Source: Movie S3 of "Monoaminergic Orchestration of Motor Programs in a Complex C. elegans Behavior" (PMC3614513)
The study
The authors examine how the monoamine tyramine and the motor circuit act in the locomotion and touch-induced escape behaviour of Caenorhabditis elegans, using mutants, electrophysiology, laser ablation and optogenetics.

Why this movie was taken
To test acute changes in DD motor neuron activity. The six DD neurons release GABA onto dorsal body wall muscles. One freely moving transgenic young adult (Pflp-13::ChR2::GFP; Pflp-13::NpHR::CFP; lite-1(ce314)), raised with all-trans-retinal, is confined between two glass slides in NGM with 30% dextran (gap about 0.127 mm). Blue light activates ChR2 (depolarises); green light activates NpHR (hyperpolarises). The CoLBeRT system tracks the worm and directs light onto the ventral nerve cord. Single greyscale view, bright worm on dark ground, with a software outline and a circle of different size at each body end (meaning not stated). Printed text includes "Recording", "Step 0" and a running number, 12725 to 15043, probably a frame counter. Time and scale are not given.

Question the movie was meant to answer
Does blue or green illumination of the ventral nerve cord alter the worm's posture or path, and if so, how?

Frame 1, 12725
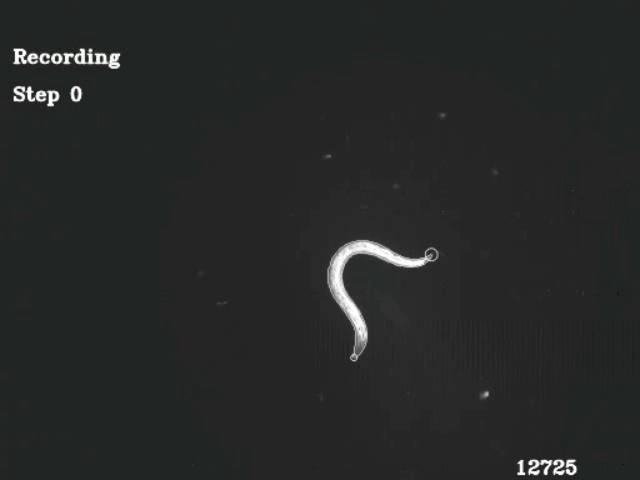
This worm crawls by passing bends along its body, each made when muscle on one side contracts while the opposite side relaxes. From other work, excitatory cholinergic motor neurons drive the muscle and also excite GABA neurons that inhibit the opposite side. The six DD cells take input in the ventral cord and send commissures to the dorsal cord, where their GABA relaxes dorsal muscle as ventral muscle contracts. The experiment shifts this balance: ChR2 should increase DD output, relaxing dorsal muscle and favouring ventral bending, whereas NpHR should lift that inhibition and favour dorsal bending. The *lite-1* mutation reduces the worm's own avoidance of blue light, and aiming at the nerve cord limits activation of *flp-13*-expressing neurons in the head.

Here the muscles hold an undulatory posture: one deep mid-body bend is flanked by shallower bends of opposite sign toward each end, so both sides can still contract and neither dominates the whole body. The broader, dimmer end is probably the head, with its translucent pharynx, and the thinner tapering end the tail. One frame cannot give direction of travel or which side is dorsal, and nothing in it shows illumination, so I take this posture as a provisional baseline.

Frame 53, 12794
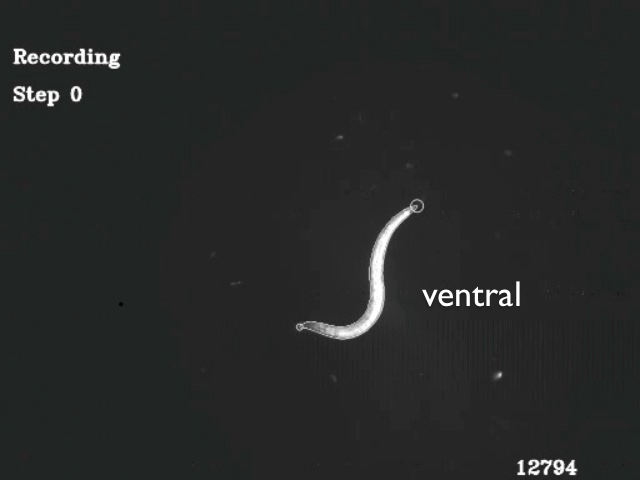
The worm is swimming forward: its motor circuit passes alternating dorsal and ventral contractions from head to tail, pushing against the viscous dextran. The added label places the ventral side, so the deep mid-body bend in the previous frame was ventral, with ventral muscle shortened. That bend moves tailward and is lost at the tail, while the dorsal bend behind the head follows it down the body. A new, shallower ventral bend comes next, and the head then swings dorsally again, completing roughly one cycle in about 47 counts. This direction of travel supports the earlier head assignment.

As each bend passes, DD neurons are probably active where the body bends ventrally and quieter where it bends dorsally, with VD neurons doing the reverse for ventral muscle. The shallower second ventral bend is ordinary variation as far as one cycle can show. No illumination or lasting bias to one side is visible, so this is baseline forward locomotion.

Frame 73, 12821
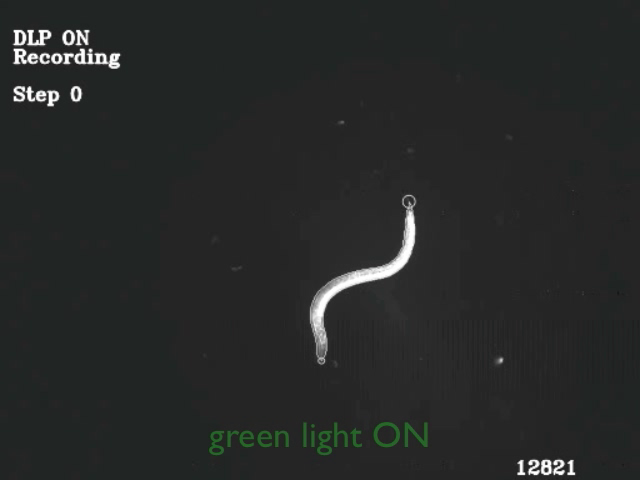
The worm is still swimming forward as green light is switched on, which should now make NpHR pump chloride into the DD neurons and silence them. Before the light, the dorsal bend behind the head had already begun moving through the mid-body, the older ventral bend was leaving at the tail, and the head had started to swing ventrally. The projector comes on between 12815 and 12817. By 12821 the new ventral bend has travelled back from the head and the head tip is starting to turn dorsally again.

Less DD GABA should leave dorsal muscle free to contract and bias the illuminated body dorsally. No such bias is clear yet. The ventral bend predates the light, and the head's dorsal turn comes about when the baseline rhythm predicts. At most six counts of light, about an eighth of a cycle, have passed. NpHR itself acts within milliseconds in other work, so any delay probably reflects slower muscle contraction and the drag of the viscous fluid, with cholinergic drive still sustaining the wave.

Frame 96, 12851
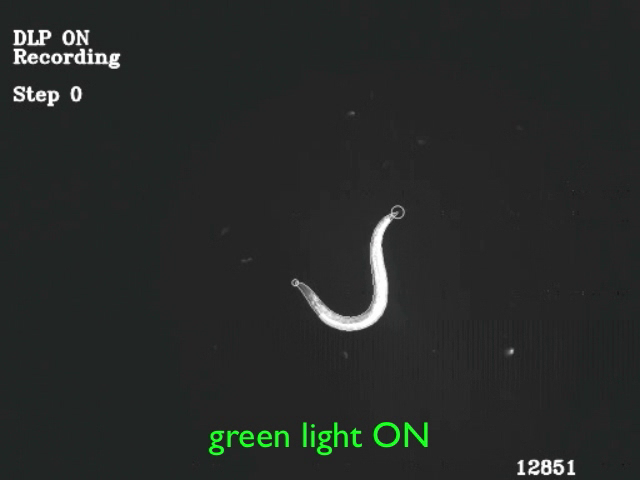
The worm's anterior half has now bent strongly toward its dorsal side, the direction expected if NpHR is silencing the DD neurons and removing GABA inhibition from dorsal muscle. The dorsal turn just starting at the head tip under the light deepens steadily and spreads back to mid-body, so the head now points away from its earlier heading. By the baseline rhythm, a new ventral bend should be appearing behind the head about now, yet none has clearly formed.

The motor circuit still passes waves rearward: the older ventral bend has moved toward the tail and persists there. Ventral muscle can therefore still contract, as expected if cholinergic drive is intact. VD neurons, probably still active, would relax ventral muscle opposite the dorsal bend and help it deepen. This is the first sign of a dorsal bias, but one bend could still be a large spontaneous turn; repeated or sustained dorsal bending would strengthen the case.

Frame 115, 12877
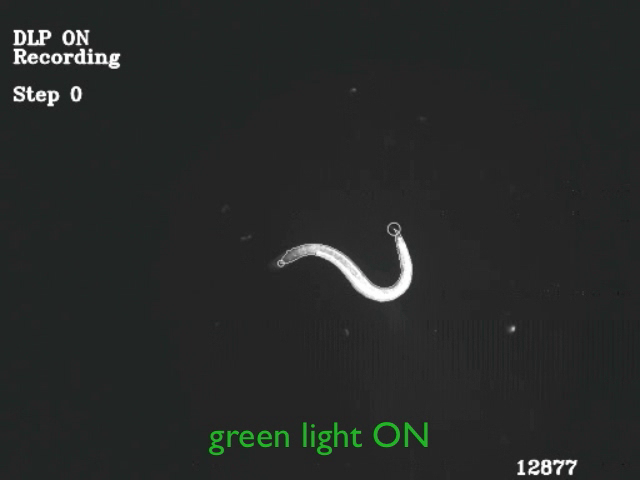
The worm first carries its dorsal bend further, then breaks out of it, so the presumed silencing of DD neurons seems to prolong and deepen dorsal bending without locking the body there. By 12859 the anterior half has curled into a U, with dorsal muscle strongly shortened. Around 12863 the head tip reverses, and by 12869 a ventral bend is forming behind it. The head's dorsal phase thus lasted about 40 counts, against roughly 23 for half a baseline cycle: the missing ventral bend was delayed, not abolished.

The deep dorsal bend now occupies the posterior body, and the older ventral bend has left at the tail, so wave propagation is intact. Dorsal muscle can probably still relax when its cholinergic drive falls, even with little DD GABA, while head circuits outside the DD system may start the ventral swing. The projector is still marked on, although the light caption is fading. A single spontaneous deep turn remains possible.

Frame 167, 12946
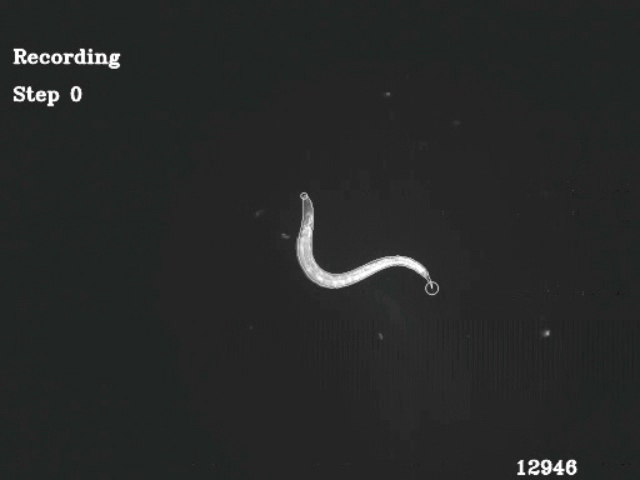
The worm has returned to regular two-sided swimming now that the green light is off, as expected if NpHR stops pumping chloride and the DD neurons regain their phased GABA output. The projector goes off between 12883 and 12885, as the deep dorsal bend left from the illumination shallows and leaves at the tail. A ventral bend follows it down the body, then a new dorsal bend grows behind the head by 12899 and has moved to the posterior body by 12923, with another ventral bend behind the head. The head now spends only about 20 counts on each side, so a cycle takes roughly 40 to 45 counts, slightly faster than the 45 to 50 before the light and much faster than the roughly 60 counts of the cycle that held the U. The body axis now points about 80° to the dorsal side of its heading before the light, so the deep bend has redirected the worm's path.

The dorsal bend at 12946 is again fairly deep without light, though no deeper than dorsal bends before it, so depth at one place is weak evidence for DD silencing. The stronger signs are timing and duration: mid-body stayed dorsal for about 45 counts under green light, against 24 to 28 for the bends before and the first one after it. That fits a reversible effect of NpHR, but a spontaneous turn remains possible after one trial.

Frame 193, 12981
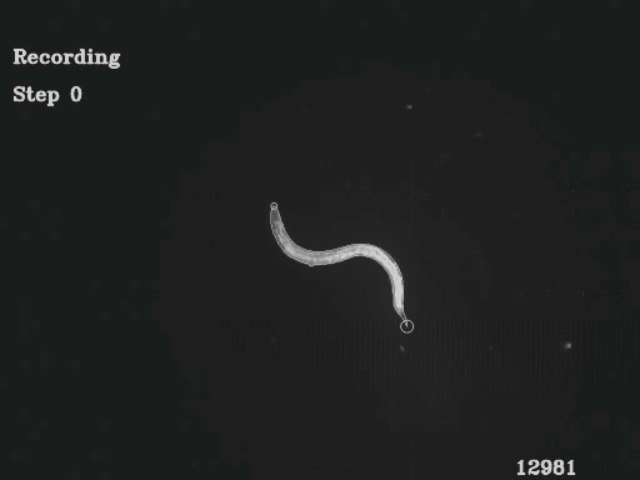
The worm keeps swimming forward on alternating dorsal and ventral contractions, with no projector marking, so its motor circuit still appears balanced after the green-light trial. The dorsal bend seen at 12946 travels down the body and reaches the tail region by 12963, while the head swings ventrally from about 12951 and the new ventral bend follows it rearward. By 12969 the head tip is turning dorsally again, and by 12981 a fresh dorsal bend has formed behind the head, with the ventral bend now in the posterior body.

The head's ventral phase thus lasts about 20 counts, close to half a baseline cycle. This strengthens the case that the roughly 40-count dorsal phase under green light was unusual. As each ventral bend passes, DD neurons are probably releasing GABA to relax the opposing dorsal muscle. The ventral bend at 12963 to 12969 is deep without light, so a deep ventral bend alone would be weak evidence of ChR2 activation later. The dimming at 12981 also affects the printed text, so it is not a change in the worm.

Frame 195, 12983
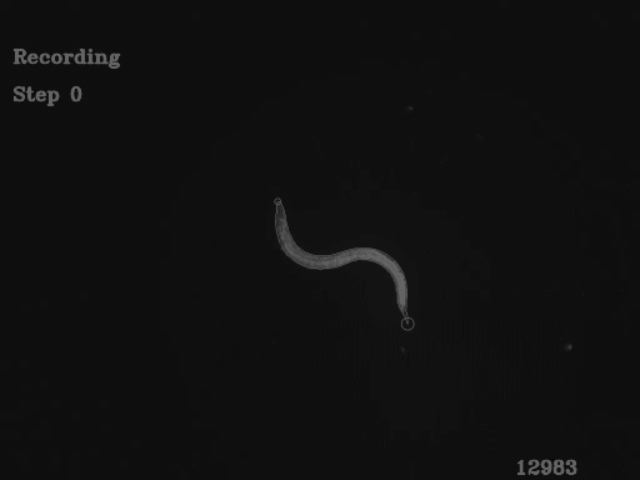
The worm is still swimming forward on its baseline rhythm, and its posture hardly changes because two counts are only about 4% of a cycle. The dorsal bend behind the head and the ventral bend in the posterior body both persist, while the head edges forward and the tail follows, so the muscles are still turning this wave into thrust. With opposite bends present at once, neither dorsal nor ventral muscle dominates. DD output is therefore probably still local and phased, higher in the posterior where the body bends ventrally and lower behind the head.

The fade dims the printed text along with the worm, so it says nothing about ChR2 or NpHR. It probably closes this segment of the recording. If the movie resumes at a later count, the phase of the wave cannot be carried across the gap, and a blue-light trial would need its own pre-light baseline.

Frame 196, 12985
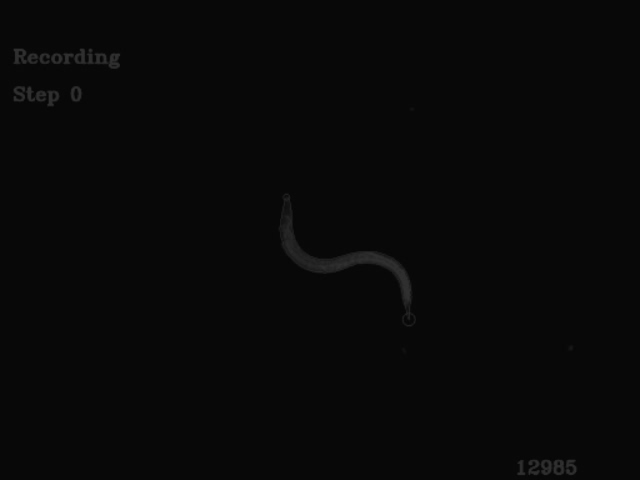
The worm continues its forward stroke: over two counts, about 4% of a cycle, its head tip swings slightly further toward the dorsal side, so dorsal muscle in the head and neck is probably still shortening. The dorsal bend behind the head deepens a little, and both it and the ventral bend in the posterior body shift slightly tailward as the head advances and the tail follows. The motor circuit is therefore still passing the wave rearward. By the earlier rhythm, the head began turning dorsally only about 16 counts ago, so this is still within a normal dorsal half-cycle and no sign of the prolonged bending seen under green light.

No projector marking is visible, and the worm and printed text fade together, so nothing here reports opsin activation. The segment closes with rhythmic, two-sided bending intact, leaving ChR2's effect on the DD neurons untested so far.

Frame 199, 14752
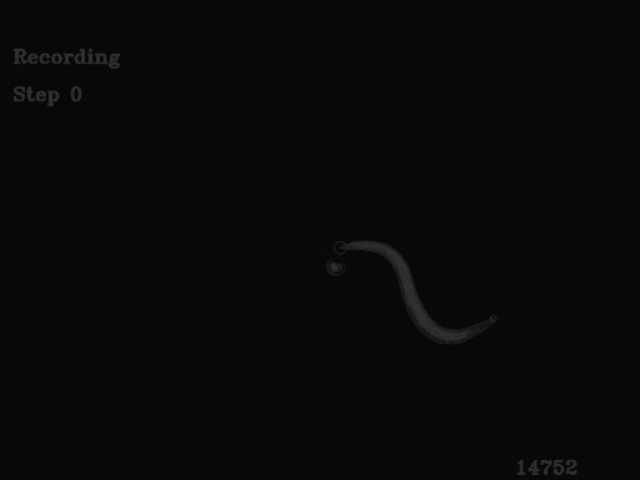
The worm resumes in a two-bend swimming posture after about 1,770 unseen counts, so its motor circuit can still contract both sides after the earlier green-light trial. One bend lies behind the head and an opposite one in the posterior body. The dimmer, translucent pharyngeal end again identifies the head. It shifts slightly toward the inside of the anterior bend as the tail edges after it, which fits forward swimming, but one count cannot establish direction.

No label marks the ventral side here. If the worm is still lying on the same flank, the anterior bend is ventral and the posterior one dorsal. DD neurons would then probably be releasing more GABA anteriorly, relaxing the stretched dorsal muscle, and less posteriorly.

No projector marking is visible, so this is provisionally a fresh baseline, with no visible sign of a lasting effect from NpHR. A blue-light trial should activate ChR2 and favour ventral bending.

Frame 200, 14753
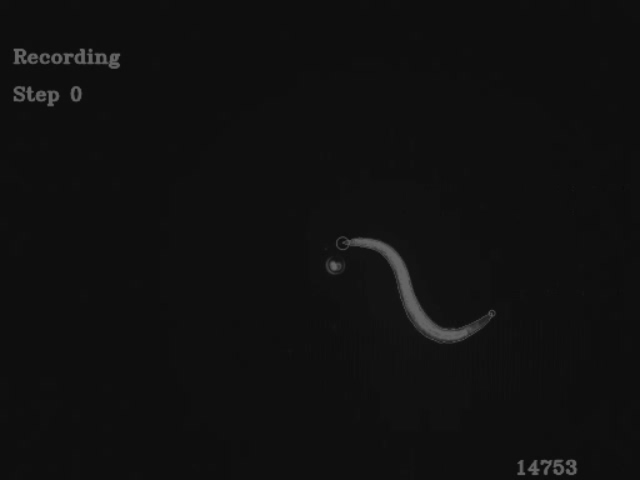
The worm holds the same two-bend swimming posture, as expected when one count is only about 2% of its earlier cycle. The head tip swings slightly further toward the inside of the anterior bend, while the tail draws in behind the body. Muscle on that side of the head and neck is therefore probably still shortening, and the tail's movement again fits forward swimming, although two successive counts cannot establish a travelling wave.

The worm and printed text brighten together as the segment fades in, so the change reports nothing about opsin activation. No projector marking or ventral label has appeared, leaving the anterior bend's ventral identity a guess. With opposite bends still present together, neither muscle side dominates, and DD output is probably still phased along the body. This remains a pre-stimulus baseline. The head's swing was already under way here, so if light comes soon, continuation of this bend alone should not be credited to ChR2.

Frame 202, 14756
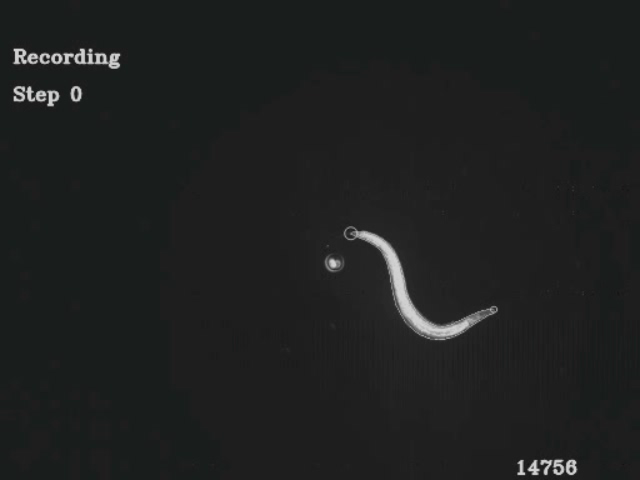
The worm is swimming forward: over these three counts, about 6% of its earlier cycle, its motor circuit carries both bends tailward. Relative to the background, the anterior bend shifts back toward mid-body, while the posterior bend shallows as it runs out at the tail, whose tip swings outward and is drawn after the body. This turns the previous notes' guess about direction into a measured rearward wave, and supports the head being at the pharyngeal end.

The head has stopped swinging toward the inside of the anterior bend and its tip now looks slightly straighter, so muscle on that side of the head is probably starting to relax before the opposite swing. That change is small. If it continues, the next bend began without light.

No projector marking or ventral label has appeared, and the brightening is still the fade-in. ChR2 is therefore presumably inactive, and the DD neurons are probably still driven by their normal phased cholinergic input.

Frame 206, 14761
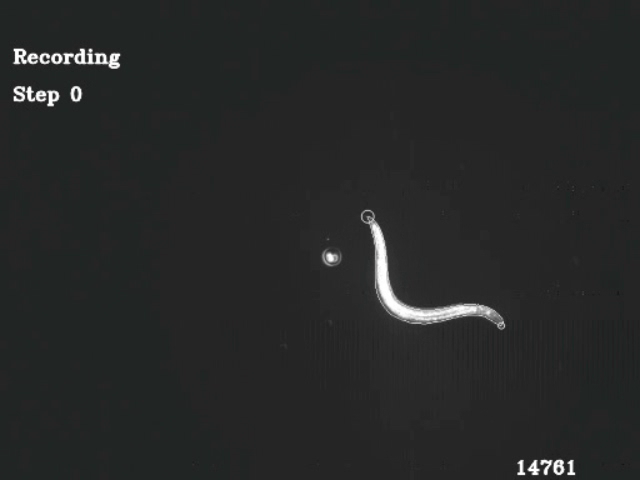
The worm has reversed its head swing and started a new bend, so its motor circuit is generating the next half-cycle without any marked light. The head tip levels out by 14757, crosses over by 14759 and keeps curling away from the inside of the older bend through 14761. This confirms the relaxation suspected at 14756. Muscle on the newly concave side of the head and neck is probably contracting, driven by head motor neurons outside the DD system.

The older bend now lies in mid-body, while the one ahead of it has nearly straightened out at the tail, so the wave is still travelling rearward. If the worm lies on the same flank as before, the new head bend is dorsal: DD output should be falling near the neck and staying high along the mid-body ventral bend. With no ventral label yet, those sides remain a guess. This early head bend belongs to the baseline rhythm, not to ChR2.

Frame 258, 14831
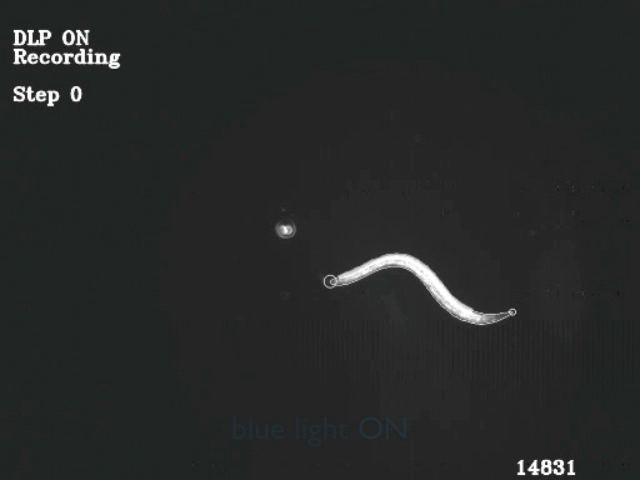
The worm has completed a full swimming cycle and is starting another as blue light comes on, so ChR2 should only now be depolarising the DD neurons. The ventral label confirms the earlier guess: the older mid-body bend was ventral and the new head bend dorsal. That dorsal bend deepens by 14773 and travels rearward. A deep ventral bend replaces it by 14796, the head turns dorsally again from about 14797 to 14800, and it is curling clearly that way by 14808. The posture of 14761 recurs at about 14803, and that of 14784 at about 14828, a cycle of 41 to 44 counts, slightly faster than in the first segment.

The projector turns on between 14829 and 14831, so at most two counts of light have passed. The ventral swing at the head began without light, near 14816, and the dorsal bend was shallower already at 14819, so neither should be credited to ChR2. If added GABA relaxes dorsal muscle, the ventral bend should deepen and the next dorsal head turn, due near 14840, should come late or fade as it enters the body.

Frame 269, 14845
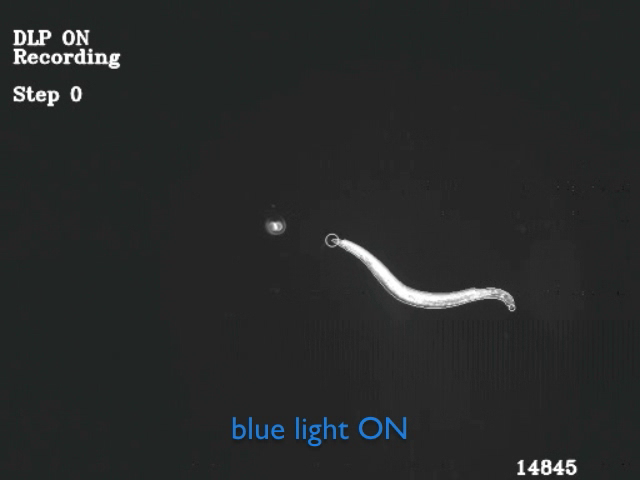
The worm begins its next dorsal head swing on schedule under blue light, so ChR2 has not visibly reset the head rhythm: the head tip levels out by about 14840 and curls dorsally by 14843 to 14845, about 40 counts after the previous dorsal swing began, close to the cycle before the light. The ventral bend behind the head moves back to mid-body and becomes shallower, reaching only about 60% of the previous ventral bend's curvature there. So far this fails to show the deeper ventral bend I expected from relaxed dorsal muscle, and the dorsal turn is not late.

The older dorsal bend has run out toward the tail, leaving the posterior nearly straight. Extra GABA from ChR2-driven DD neurons could help flatten it, but normal wave propagation would also remove it. The new dorsal turn is at the head, where motor neurons outside the DD system dominate, so dorsal muscle there can contract even if body dorsal muscle is inhibited. The shallow ventral bend began before the light and may be ordinary variation. The test is whether this dorsal bend grows or is suppressed as it enters the body.

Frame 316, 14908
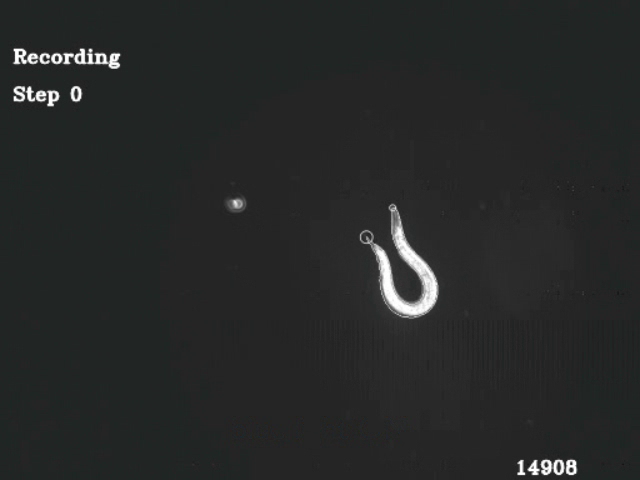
The worm now bends deeply toward its ventral side, as expected if ChR2-driven DD neurons release extra GABA that relaxes dorsal muscle so ventral muscle can shorten with less opposition. This came late. The dorsal bend begun near 14840 first sharpens into a hook at the head by 14850, then loses about half its curvature in the anterior body and crosses mid-body at about the usual depth by 14868. Dorsal muscle was therefore at most partly suppressed, and cholinergic drive could still contract it under the light. The head lingers on its dorsal side for about 30 counts, against 18 or 19 before. It then swings ventrally by 14874 and keeps curling, and by 14897 the anterior body has folded back through about 210°, with nearly twice the curvature of earlier ventral bends.

This mirrors the dorsal U under green light. The projector goes off between 14897 and 14899, and around 14900 the head tip meets the posterior body and slides along it toward the tail. The worm thus makes an omega-like turn, although no reversal came first. By 14908 the ventral bend occupies mid-body and the front of the body has bent away dorsally, so the wave was never locked. ChR2 activation probably deepened this bend, but the delay and single trial leave a spontaneous turn possible: in other work, large spontaneous omega turns are ventral (PMC5030097).

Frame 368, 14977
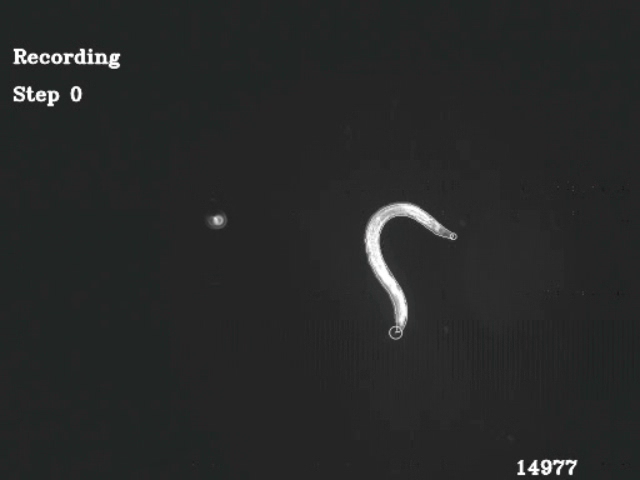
The worm has gone back to regular two-sided swimming with the light off, as expected if ChR2 closes and the DD neurons return to phased GABA release. The deep ventral bend moves tailward and runs out at the tail by about 14943, with a shallow dorsal bend following it. The next ventral bend, started at the head between 14931 and 14943, is also shallow, and the head is dorsal again by 14955. Dorsal head swings begin near 14898 and 14946, about 48 counts apart, so the cycle is still a little longer than the 41 to 44 counts before the light. The body axis now points about 85° to the ventral side of its earlier heading, so the fold has redirected the worm.

The ventral head phase lasts under 24 counts, against roughly 30 under blue light, which favours a reversible ChR2 effect.

By 14977, however, the anterior half has bent deeply dorsally and redirected the head, with no light marked. Head motor circuits and cholinergic drive can therefore produce large dorsal bends without NpHR, although this one spans a little over 100°, less than the roughly 160° of the U under green light. Rebound after DD activation or ordinary steering could contribute, so bend depth alone remains weak evidence for either opsin.

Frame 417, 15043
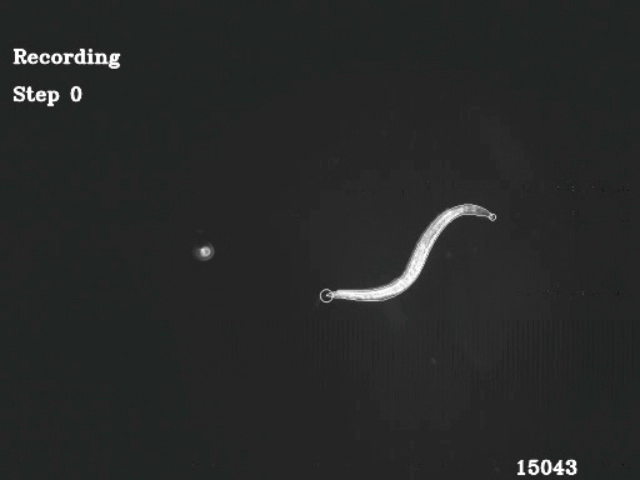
The worm carries its deep dorsal bend out along the body and goes on swimming forward, so one large bend leaves its wave-generating circuit intact. By 14988 this bend has moved behind mid-body and the head is curling ventrally. A dorsal bend at the head by 15011, a fairly deep ventral one by 15032 and another dorsal bend at the head by 15043 follow, each earlier bend passing tailward. The body axis ends only about 25 to 30° to the dorsal side of where it pointed before this bend, against about 80° after the green-light U, so the unlit bend steered the worm much less.

Similar head phases recur about 35 counts apart, faster than the 41 to 50 seen before either light. With no light marked, faster cycling probably reflects drive from head and cholinergic circuits, perhaps raised arousal, rather than direct opsin action; DD neurons would then be following with phased GABA.

The preceding unlit dorsal head phase lasted about 32 counts, approaching the 37 to 40 under green light, so I should soften my reliance on timing. Across the movie, green light coincided with dorsal turning and blue with ventral turning, as DD control of dorsal muscle predicts, but one trial each cannot exclude spontaneous turns.

